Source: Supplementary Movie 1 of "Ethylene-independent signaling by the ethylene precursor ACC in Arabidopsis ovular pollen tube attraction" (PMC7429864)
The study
The authors ask whether ACC, the amino acid from which plants make the hormone ethylene, has a role of its own in Arabidopsis thaliana reproduction. They use mutants in ACC synthesis, pollen tube guidance assays, electrophysiology and calcium imaging.

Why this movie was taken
It is the ACC treatment without inhibitor; a companion movie shows ovules given the glutamate receptor antagonist CNQX before ACC. Ovules of the ethylene-insensitive mutant ein2-5 express the cytosolic calcium sensor GCaMP3 (brighter when calcium rises). They were cut from pistils 24 h after emasculation, laid on a thin layer of agar medium and treated with 500 µM ACC added onto the medium. The microscope was refocused right after addition. Fluorescence microscopy, single channel, unprocessed greyscale, one field with several ovules. Images 10 s apart, 60 frames, so about 10 min; played at 7 frames per second. No clock or scale bar; it is not stated whether any frames precede the ACC.

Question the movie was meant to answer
Does cytosolic calcium in the ovules change over time with ACC treatment, and if so, when and where?

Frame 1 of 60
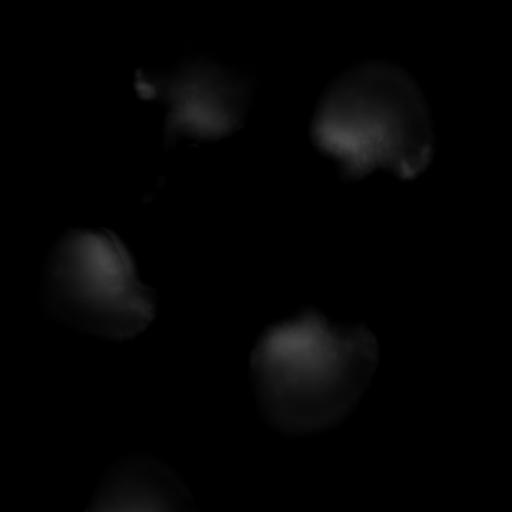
These are mature, unfertilised Arabidopsis ovules, four largely in view and one cut off by the field edge. In each, maternal integuments enclose an embryo sac containing the egg cell, central cell and two synergids. The funiculus once tied the ovule to the placenta, and the micropyle is the opening through which a pollen tube enters. Synergids are known to secrete LURE peptides that guide the tube there.

Resting plant cells hold cytosolic calcium near 100 nM by pumping it into the wall, vacuole and ER, so opening a channel gives a rapid influx. Glutamate receptor-like channels, which amino acids can gate, are candidate targets for ACC. Because ein2-5 blocks the main ethylene pathway, a response here would be hard to attribute to ethylene made from ACC.

GCaMP3 is dim in every ovule, consistent with low calcium, although ACC may already be on the agar and diffusing in. The signal is stronger on one side of each body, probably toward the chalaza and funiculus, and two ovules have a small brighter patch at a tip, perhaps micropylar or cut tissue. With a single-wavelength sensor, thickness, expression and focus could produce these differences, so each ovule's later change against this start is the useful measure.

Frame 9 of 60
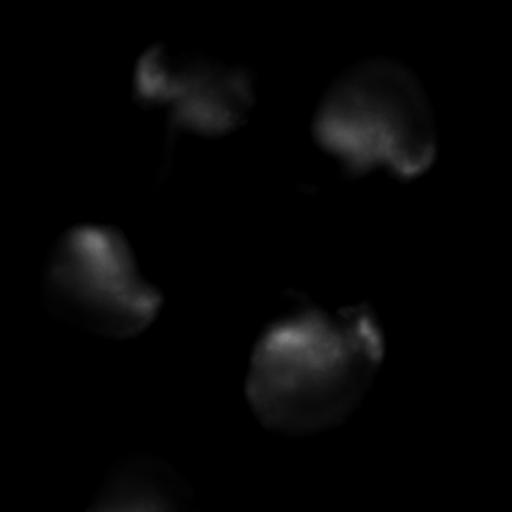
Cytosolic calcium is now rising in restricted groups of cells, starting at one end of the ovule. In the two upper ovules, the small tip patches brighten and enlarge within about 30 s, and in the upper left one the signal later extends toward the body. The lower ovule's tip, dim at first, lights up at about 40–50 s as two spots that become a strong band by 80 s. A second area near its presumed chalaza and funiculus brightens too, and the left ovule rises modestly at similar places.

The tips lie beside the notch where the funiculus joins, so they are probably micropylar. The patches look superficial, suggesting integument cells, though synergids cannot be excluded.

Staggered onsets fit ACC reaching ovules at different times and opening calcium channels, possibly glutamate receptor-like. Some focus drift is likely, but it would not easily produce growing patches at separate times. Wounding or the added liquid could also contribute.

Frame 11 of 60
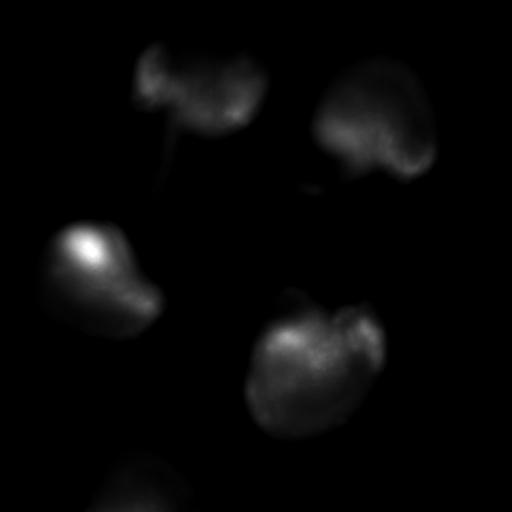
The left ovule now produces a steep calcium surge near its presumed chalazal end, at the opposite pole from its tip. GCaMP3 there doubles within one 10 s interval and climbs further by the next, while the ovule's tip keeps rising more gently, by about 40% over the 20 s. A modest rise turning this abrupt suggests channels opening together, perhaps amplified by calcium released from internal stores. The smooth, blurred focus is probably a group of cells below the surface rather than a single cell, and dense cytoplasm or high sensor expression could exaggerate it.

In the upper left ovule, cells at the far end of the body light up over 20 s, roughly tripling their signal, while its tip holds steady. The region between them is still dim, so this second site was not reached by a continuous front from the tip. The upper right tip also holds. In the lower ovule, the signal spreads from the tip toward the notch.

The responses are therefore not confined to the tip. Such local, unsynchronised changes argue against a field-wide focus or lighting shift, but a wound signal from the cut funiculus could also reach the chalaza.

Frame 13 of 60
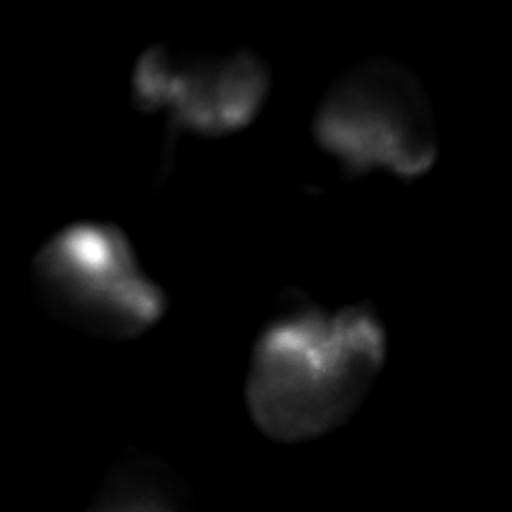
Calcium is now rising in new groups of cells between those already active, so the response is spreading within ovules while most earlier sites hold. In the lower ovule, a small cluster in the notch between the tip and the presumed chalazal area brightens abruptly in the last 10 s. Its compact, sharp spots suggest a few surface integument or funiculus-junction cells. The tip band loses contrast as its signal extends toward the notch. The upper left ovule likewise gains a patch where tip meets body and another in the body beside its far-end site, so its two separate sites are beginning to join up from both sides.

The left ovule's surge levels off near its peak, although detector saturation hides further rise; the outer flank beside it is only just becoming visible, and its tip rises by another 40%. The upper right tip neither gains nor loses signal.

Cells may be relaying the signal to neighbours, but ACC could also diffuse this far within seconds, so spread alone does not demonstrate a propagating wave.

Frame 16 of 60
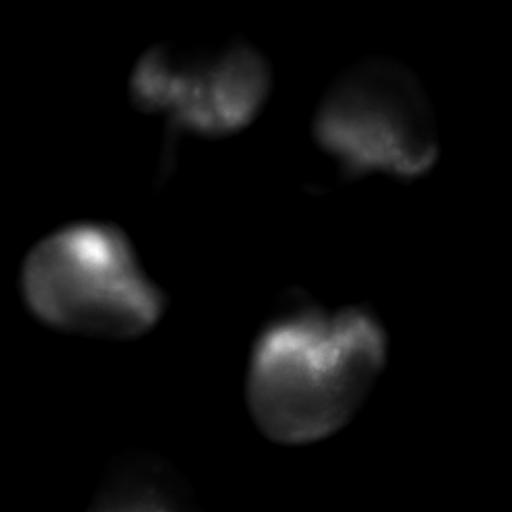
Calcium is now rising across most of the left ovule's body as the chalazal surge begins to subside. The previously dark outer flank switches on almost as one: only its shoulder beside the surge glows faintly at first, then cells along about half the ovule's length start within the same 10 s and reach half their peak together in the next. The ovule therefore looks larger because more cells report calcium, not because it swelled. Glare from the surge is an unlikely cause, since the bright core shrinks slightly while the flank gains. No cell-by-cell order is resolved here. In leaves, local wound waves start at about 7.5 µm/s (PMC9586480), fast enough to cross this flank between two images, so a rapid relay and ACC wetting the whole surface at once look alike. One area near the tip stays darker, and the tip itself begins to dim.

The lower ovule's notch cluster broadens and merges with its chalazal area, and its far margin rises. The upper left ovule's far flank fills in and small discrete spots appear mid-body, probably single cells or small groups. The upper right ovule gains only slightly near its notch, so each ovule keeps its own timing.

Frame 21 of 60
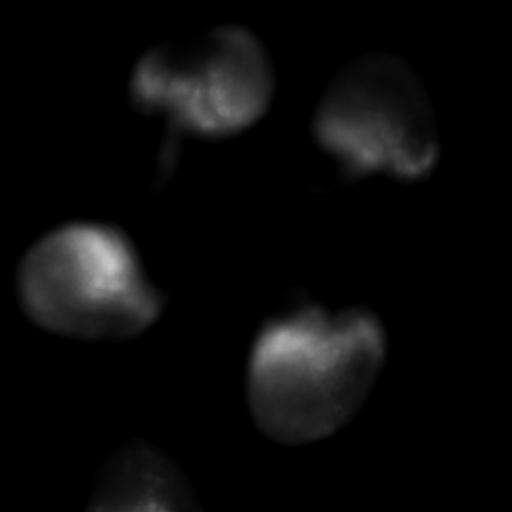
The left ovule is clearing calcium from its first surge site while cells between that site and the micropylar tip take over. The chalazal signal falls by about a quarter, mostly within 20-30 s, and stretches into a band along the flank, with its brightest part now nearer mid-body. GCaMP3 releases calcium in under a second at body temperature (PMC4630588), so a decline this slow probably reflects pumps restoring resting levels. A focus shift would not easily dim one site while the adjacent cells gain. The brightest part moves only about a tenth of the ovule's length in 50 s, whereas the outer flank switched on within 10-20 s. Because the tip also peaked before this middle zone and is now fading, these cells look like late joiners between two earlier sites rather than the front of one wave.

The upper right ovule fires a compact spot beside its notch within 10 s, which holds for about 40 s and then starts to fade, probably a few integument or funiculus-junction cells.

The lower ovule's notch cluster and far margin fade while its chalazal area declines less. The upper left ovule brightens mid-body, mainly in the last 10-20 s, its far rim lights up, and the ovule-side half of its funiculus rises faintly in the last 10 s. The ovule cut off by the field edge now responds too, gradually and with small bright spots.

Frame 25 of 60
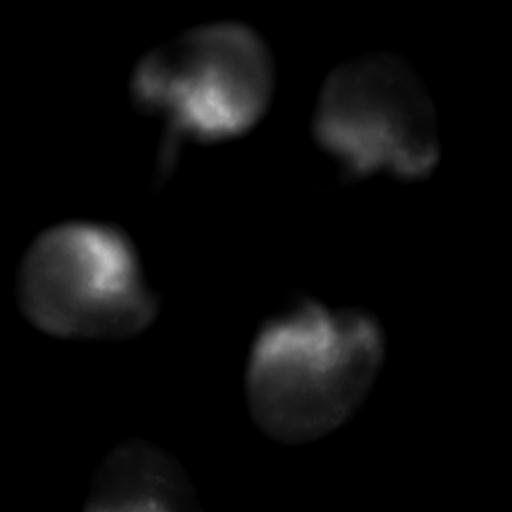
The upper left ovule is now the most active, with calcium rising in body cells beside the funiculus attachment while its tip fades. Two bright streaks there intensify over 40 s, and the darker gap between them fills in, so GCaMP3 now reports one broad patch. Intervening integument cells have probably joined in, though deeper out-of-focus cells may contribute. The rim of the body at the far end also lights up, so nearly the whole ovule outline is now active. This climb is steadier than the left ovule's sudden surge, perhaps because cells are recruited one after another. The funiculus stays faint, brighter toward the ovule than toward its free end, so it shows no strong wave arriving from the cut.

The left ovule keeps clearing calcium: its tip and flank dim, leaving a narrower active band. In the lower ovule, a streak at the funiculus junction brightens by over a third within 40 s, while the notch cluster beside it holds and the chalazal area falls. These junction cells had been only moderately active, so they probably respond late rather than a second time. The upper right ovule's tip and notch spot fade, and its outer margin gains only a faint glow.

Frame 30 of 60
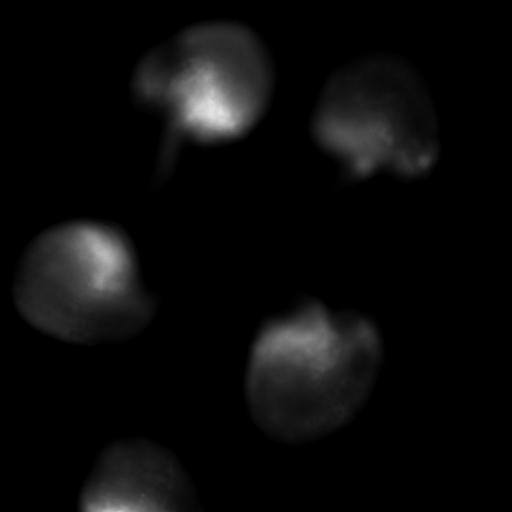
The partly visible ovule at the field edge now mounts its main calcium response, almost five minutes into the movie, while the left and lower ovules keep recovering. Its GCaMP3 signal climbs steadily over about 40 s, and a broad band forms alongside and then takes in the few bright spots seen earlier, so neighbouring cells have probably joined the first responders. Such a late onset fits slow ACC arrival or lower sensitivity better than an immediate jolt from the added liquid. The field edge hides which pole is responding.

In the upper left ovule, calcium keeps rising beside the funiculus attachment and extends into the body as the tip fades. This sustained climb of over a minute implies that entry or release still outpaces the pumps, or that more cells keep joining. The funiculus stays faint.

The upper right tip dims overall, yet one small spot in it sharpens abruptly about 20 s into this interval and persists. A second spot builds up at the base of its funiculus over the next 30 s. Each is probably a single cell or small group responding independently. Bleaching could add to the fading, but not explain these gains.

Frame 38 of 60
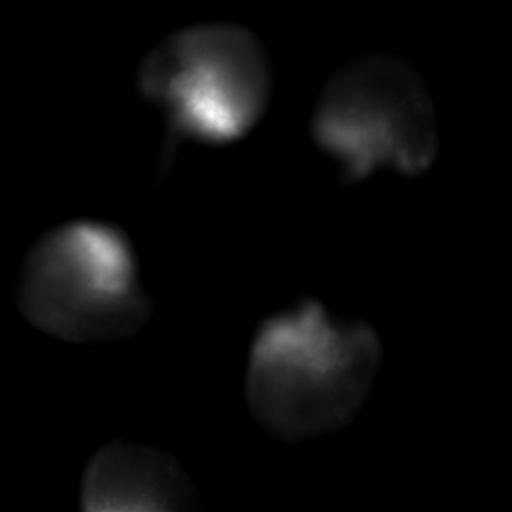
The ovules are now mostly clearing calcium, but a few cells still fire. In the ovule at the field edge, the bright GCaMP3 band present at the start loses about half of its gain within 40 s and then declines slowly, so this late responder keeps a raised level after its peak. Pumps probably regained control as entry slowed, though the active front could also have moved out of view. In the last 20 s a thin strip along the outer margin of the same ovule lights up, probably integument cells recruited as the first band fades.

The upper left ovule behaves differently: calcium stays high in cells beside the funiculus attachment, but the patch narrows into a band along the body margin while the tip dims further. Continued entry or release there must roughly balance removal. Its strong signal argues against bleaching alone explaining the edge ovule's fall.

The upper right ovule's small spots fade, so those local responses were transient too. The left ovule's chalazal band rises again by about a tenth, and the lower ovule's funiculus junction, which had been dimming, brightens briefly near its stalk. Such small rebounds suggest weak repeat activity, though slight focus drift could contribute.

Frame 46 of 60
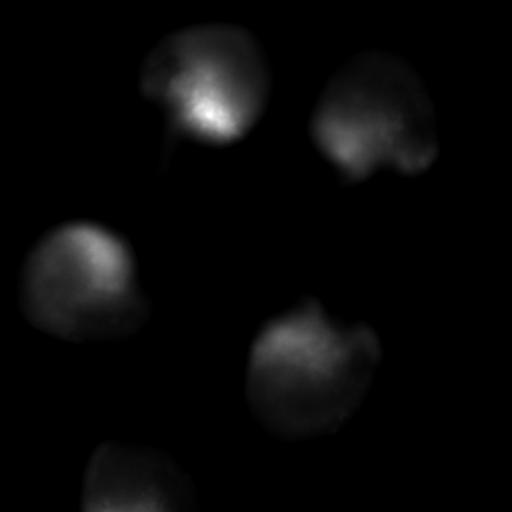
The upper right ovule, until now the weakest responder, starts a late calcium rise on its presumed chalazal and funiculus side, almost seven minutes into the movie. Beginning about 40 s into the interval, the signal beside the notch more than doubles over 20-30 s and concentrates into one compact patch, while the tip that responded first stays low. The other ovules mostly hold or fade, so this is a local response rather than a focus change. Tip first and body later repeats the rough order seen in the upper left ovule, though minutes slower, and it follows this ovule's smaller, brief spots at the notch and funiculus base.

The upper left ovule keeps calcium high beside the funiculus attachment, with the peak tightening within the patch, as the funiculus itself fades further. That sustained activity without a strong funicular signal weakens the idea of a wave from the cut end.

The left and lower ovules dim slowly and without new sites, consistent with pumping back toward rest, to which bleaching may contribute. In the edge ovule, the margin strip peaks early in the interval and fades, and its first band flickers up for about 20 s before dimming again.

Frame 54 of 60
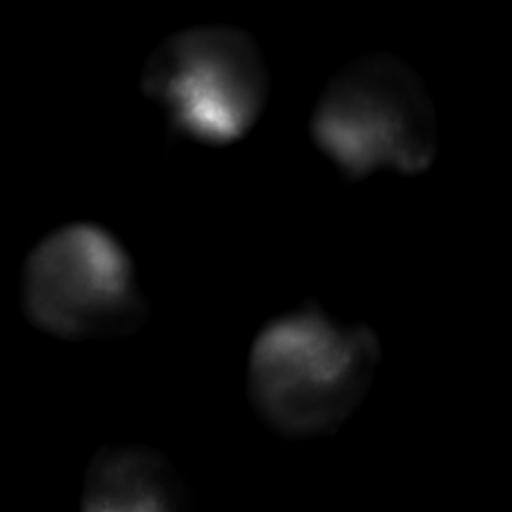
The lower ovule starts a second, small calcium response in cells just inside the notch, about eight minutes into the movie and well after its first wave subsided. Faint GCaMP3 spots appear there about 30 s into the interval, then strengthen and join into a short band reaching into the body over the next 40-50 s. A broad, diffuse rise also begins across the body beneath it. The older chalazal signal holds and the funiculus junction dims slightly. The spots suggest a few integument cells responding first and neighbours joining. Some focus drift is possible, but the ordered local gain favours a real rise. Cells near this place were active earlier, so they may have refilled their stores and fired again, or late neighbours may be responding for the first time.

The upper right ovule's late patch has already lost most of its gain, so it was brief and confined. The edge ovule begins a faint diffuse rise in its interior. The upper left ovule stays the most active but dims slightly at its peak, while the left ovule declines by about a quarter. Pumping and some bleaching could both contribute.

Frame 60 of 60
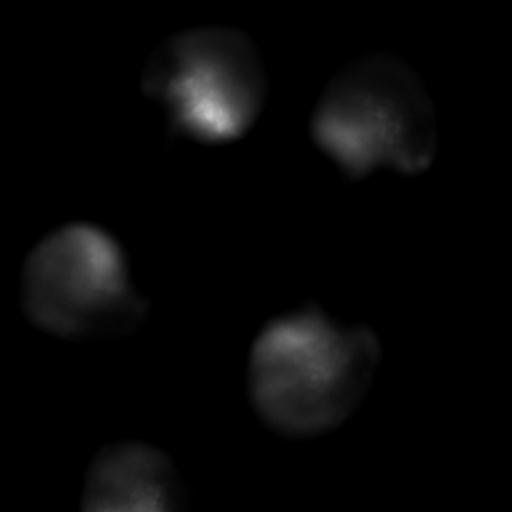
Calcium signalling is not over as the movie ends: the lower and edge ovules brighten broadly while the upper left and left ovules keep clearing calcium. In the lower ovule, the band inside the notch softens and fades after about a minute and a half, but the diffuse rise in the body below it continues, by about a third over this interval. The edge ovule gains a similar diffuse interior signal and a grainy patch. Both are probably second responses of deeper or out-of-focus integument cells, and their smoothness means slow focus drift could contribute. Bleaching cannot, since these signals rise. In the upper right ovule, fine spots appear faintly between its chalazal patch and tip in the last 20 s, perhaps a few more integument cells.

The left ovule's flank dims, while the upper left ovule stays high beside the funiculus, about a quarter below its peak.

Over ten minutes, every ovule raised calcium, in local patches with its own timing and without needing the main ethylene pathway. That fits ACC gating calcium channels, but ACC specificity and glutamate receptor involvement require mock-treated and CNQX comparisons.

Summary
Resting ovule cells keep cytosolic calcium low with pumps; opening channels lets it rise, and GCaMP3 reports this. Here each ovule raised calcium in local groups of cells, probably mostly maternal integument, on its own schedule. The presumed micropylar tips of the two upper ovules brightened first, from the start, and the lower ovule's from 40-50 s. The left ovule's two ends began together; its presumed chalazal end surged at about 90-100 s, and its flank switched on almost as one at 130-150 s as the first site began to clear. The lower ovule's notch cluster fired at about 120 s. The upper left ovule built a patch beside the funiculus attachment by 240 s and kept most of it to the end, whereas the edge ovule peaked at about 300 s and lost about half of its gain within a minute. The upper right ovule responded weakly overall, with brief spots from 160 s and 260 s and a compact patch from about 410 s. The lower ovule had a small second response near the notch at about 480-560 s, and diffuse late rises continued in the lower and edge ovules to the end. Most other sites dimmed, consistent with pumps removing calcium, though bleaching may contribute. Signal could spread by cell-to-cell relay or by ACC diffusion; in leaves, diffusing amino acids that open GLR3.3 are proposed to carry local calcium waves (PMC9586480).

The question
Yes, cytosolic calcium changes over time during ACC treatment, in all five ovules but unequally: at peak, whole-ovule signal is about 1.5 times the start in the upper right ovule and about 4 to 7 times in the others, values that a black background cut-off probably inflates. Frames 1 to 13 show the first rises at the tips and presumed chalazal areas; frames 16 to 25 show spread into flank, notch and funiculus-side cells; frames 30 to 38 show the edge ovule's late rise and partial fall; frames 46 to 60 show local and diffuse late responses. The movie answers when and roughly where, but only partly. Blur prevents cell identification, and the exact time of ACC addition, any pre-treatment baseline and a mock control are missing. Refocusing may affect the earliest frames. In the companion movie, two CNQX-treated ovules reached at most about 1.7 times their starting signal, without an abrupt surge like the left ovule's. That fits glutamate receptor-like channels taking part, but those ovules started brighter and are few. The upper right ovule here rose no more than they did, so neither movie alone shows that ACC or these channels caused the rises.

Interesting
First, the tip responds well before the body in the upper left ovule, by about a minute, and in the upper right ovule minutes before its late patch. The lower ovule's tip leads by only 10-30 s, and the left ovule's two ends start together. The micropylar integuments may be more sensitive or more accessible to ACC. Confidence is low to moderate. Local ACC application to each pole, with confocal imaging, would test this.

Second, response duration differs: the edge ovule's band loses about half its gain within 40 s, yet the upper left ovule stays high for over five minutes. Cells may differ in channel inactivation or pumping, or the site may be damaged. I am confident of the difference, not its cause. A ratiometric sensor, a viability dye and washing out ACC would help.

Third, the lower ovule's notch area becomes active again about six minutes after its first response. Store refilling could allow repeat firing, or late neighbours may respond once. Confidence is low. Single-cell confocal tracking, with calcium chelated outside or the stores emptied, would distinguish these.

